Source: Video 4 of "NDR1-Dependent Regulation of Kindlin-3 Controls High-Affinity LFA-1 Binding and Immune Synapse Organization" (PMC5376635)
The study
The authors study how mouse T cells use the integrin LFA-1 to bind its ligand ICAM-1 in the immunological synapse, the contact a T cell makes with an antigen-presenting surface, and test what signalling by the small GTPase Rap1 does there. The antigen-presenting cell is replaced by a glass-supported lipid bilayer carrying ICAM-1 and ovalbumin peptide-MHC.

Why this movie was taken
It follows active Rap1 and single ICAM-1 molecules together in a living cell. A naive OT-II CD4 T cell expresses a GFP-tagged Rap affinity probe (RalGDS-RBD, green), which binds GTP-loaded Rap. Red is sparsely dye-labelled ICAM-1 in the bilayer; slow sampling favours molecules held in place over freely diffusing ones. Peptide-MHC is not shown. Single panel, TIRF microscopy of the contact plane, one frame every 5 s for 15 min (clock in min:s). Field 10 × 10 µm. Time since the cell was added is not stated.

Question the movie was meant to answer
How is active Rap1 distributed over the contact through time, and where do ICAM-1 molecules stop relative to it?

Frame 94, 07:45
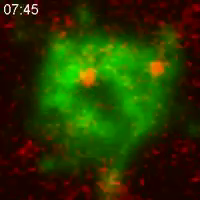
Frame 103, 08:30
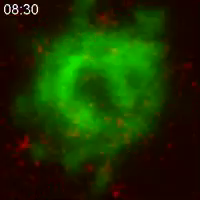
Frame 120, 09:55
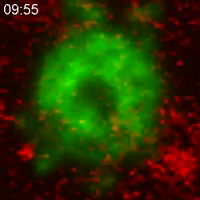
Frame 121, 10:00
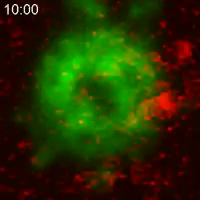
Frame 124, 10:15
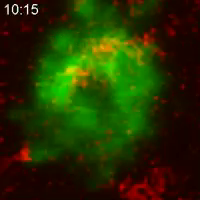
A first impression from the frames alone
Two of the three long ICAM-1 stops use almost the same stretch of rim, minutes apart. Seen: the 07:15 spot lies within a few tenths of a micron of where ICAM-1 is held at 11:05-11:30. The 07:20-07:50 stop is about 1 µm away on the same rim sector, and one-sample gatherings at 10:15 and 12:45 fall in this sector too. Inference: the cell may keep a long-lived capture site there, such as clustered primed LFA-1, a persistent Rap1 GEF site or an actin node, that outlasts any single bond. A bilayer defect under the cell would give the same recurrence.

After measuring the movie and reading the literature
ICAM-1 stops recur near a Rap1-rich rim
In one T cell, single adhesion molecules stopped more than once near the same side of the contact ring, but no more tightly than chance would give, in a zone of active Rap1 that the paper's own figure already maps.

The deciding tests, viewing the same bilayer without the cell and co-imaging LFA-1, cannot be run. All that follows comes from one cell.

The first reader saw two of three long ICAM-1 stops share one stretch of inner rim and proposed a lasting capture site. No pair of the three long stops lies within 0.5 µm. The 07:20-07:50 stop is 0.97 µm from the late one. What does coincide is a single-sample spot at 07:15, which lies 0.26 µm from the mean of the late stop. Relative to the cell's dark centre, which moved, this becomes 0.52 µm.

The late stop is itself not a point. It moves 0.34 µm per sample along a line, three times more than other stops or a fixed spot outside the cell, and two spots show at once in two frames. This speaks against a single bilayer defect, though fixed red spots do exist in this field. Most samples on the stretch come from this one 70 s episode.

Is it more than chance? Of 12 separate rim events, the fullest 0.5 µm disc holds 3 (P=0.42). Across seven automatic settings, six give P=0.16 or more; the loosest, with 34 events, gives P=0.052. The test would nearly always find 5 re-uses in 12 but seldom 3, so a weak site could be missed.

Other movies give no robust repeat, 0 of 3 with cells. The fast naive and blast movies first showed twofold re-use, mostly because long stops were cut into pieces. After joining pieces over 30 s, 8 pairs against 6 and 14 against 10 remain within 0.3 µm. Some settings keep a small uncorrected excess (P down to 0.011), which counts against my reading. The kindlin-3 movie shows none.

The rim events do favour active Rap1: mean percentile 0.72 against 0.50 expected (P=0.004), though only 5 of 12 lie in the top quarter, the strictest list is not significant (P=0.063), and part of this is distance from the centre. Whether Rap1 causes the stops is untested here.

That association is the paper's message. Fig. 3B is this movie: its panels match frames 76-100 by eye, an arrowhead marks the 07:15 spot, and its map shows the same string of stops on the left rim. The text calls the inner Rap1 zone stable and stops frequent there. Nothing I read or viewed tests site memory.

What is left is a moving, line-like capture episode seen once, with about an 8% chance of being a real and new structure.

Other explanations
1) Long-lived sub-micron capture site (LFA-1 cluster, GEF site or actin node) lasting minutes: about 13%. For: frame 88 is 0.26 µm from the late mean in image coordinates; two spots at once; loosest scan P=0.052; small excess in the naive and blast movies. Against: other scans at chance; the distance doubles to 0.52 µm relative to the cell's centre; the long stop is 0.97 µm away. LFA-1, talin and actin not imaged.
2) Bilayer defect under the cell: about 7%. For: a fixed red spot outside the cell near (25-35,145) recurs through most of the movie; closeness is better in image than in cell coordinates (0.26 vs 0.52 µm). Against: that spot steps 0.07-0.11 µm, the rim spot 0.34 µm along a line; the site shows no lasting spot in other periods (mean DoG 2.8-6.8 vs 48.7). The decisive test, the same patch without the cell, cannot be run.
3) One molecule sliding along the rim as the whole late episode: about 5%. For: lag-1 autocorrelation 0.52 along the line. Against: two spots at once; steps larger than the nearly sessile stops in the paper (about 10^-3 µm²/s).

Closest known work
Nearest: PMC5376635 (source, opened). Same cell and same stops, already mapped as lying at Rap1-high inner rim; no timing or site re-use.
PMC9179313 (review presenting these data, opened): stable stops are in the inner pSMAC and nearly sessile, suggesting cytoskeletal tethering; zone-level, nothing on recurrence in the passages read.
PMC10776856 (opened): LFA-1 forms discrete nanoclusters at the synapse in CD8 cells; would make a capture site plausible, but no repeated ligand stops in the passages read.
PMC12993941, PMC5778112 (abstracts only): different questions.
Left as new: only the time order and the moving, line-like late episode in 1 cell, neither shown to be a lasting site.

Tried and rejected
Raw pair counts in the naive and blast movies (P<0.001) are mostly one long stop broken into fragments; a smaller excess remains and is reported. Rap1-weighted as well as uniform chance. Seven detection and linking settings. Cell movement: positions recomputed relative to the dark centre, which weakened the recurrence. Bilayer defect compared with the fixed spot outside the cell. Drift of several pixels over 15 min limits closeness claims across minutes to roughly 0.3 µm.

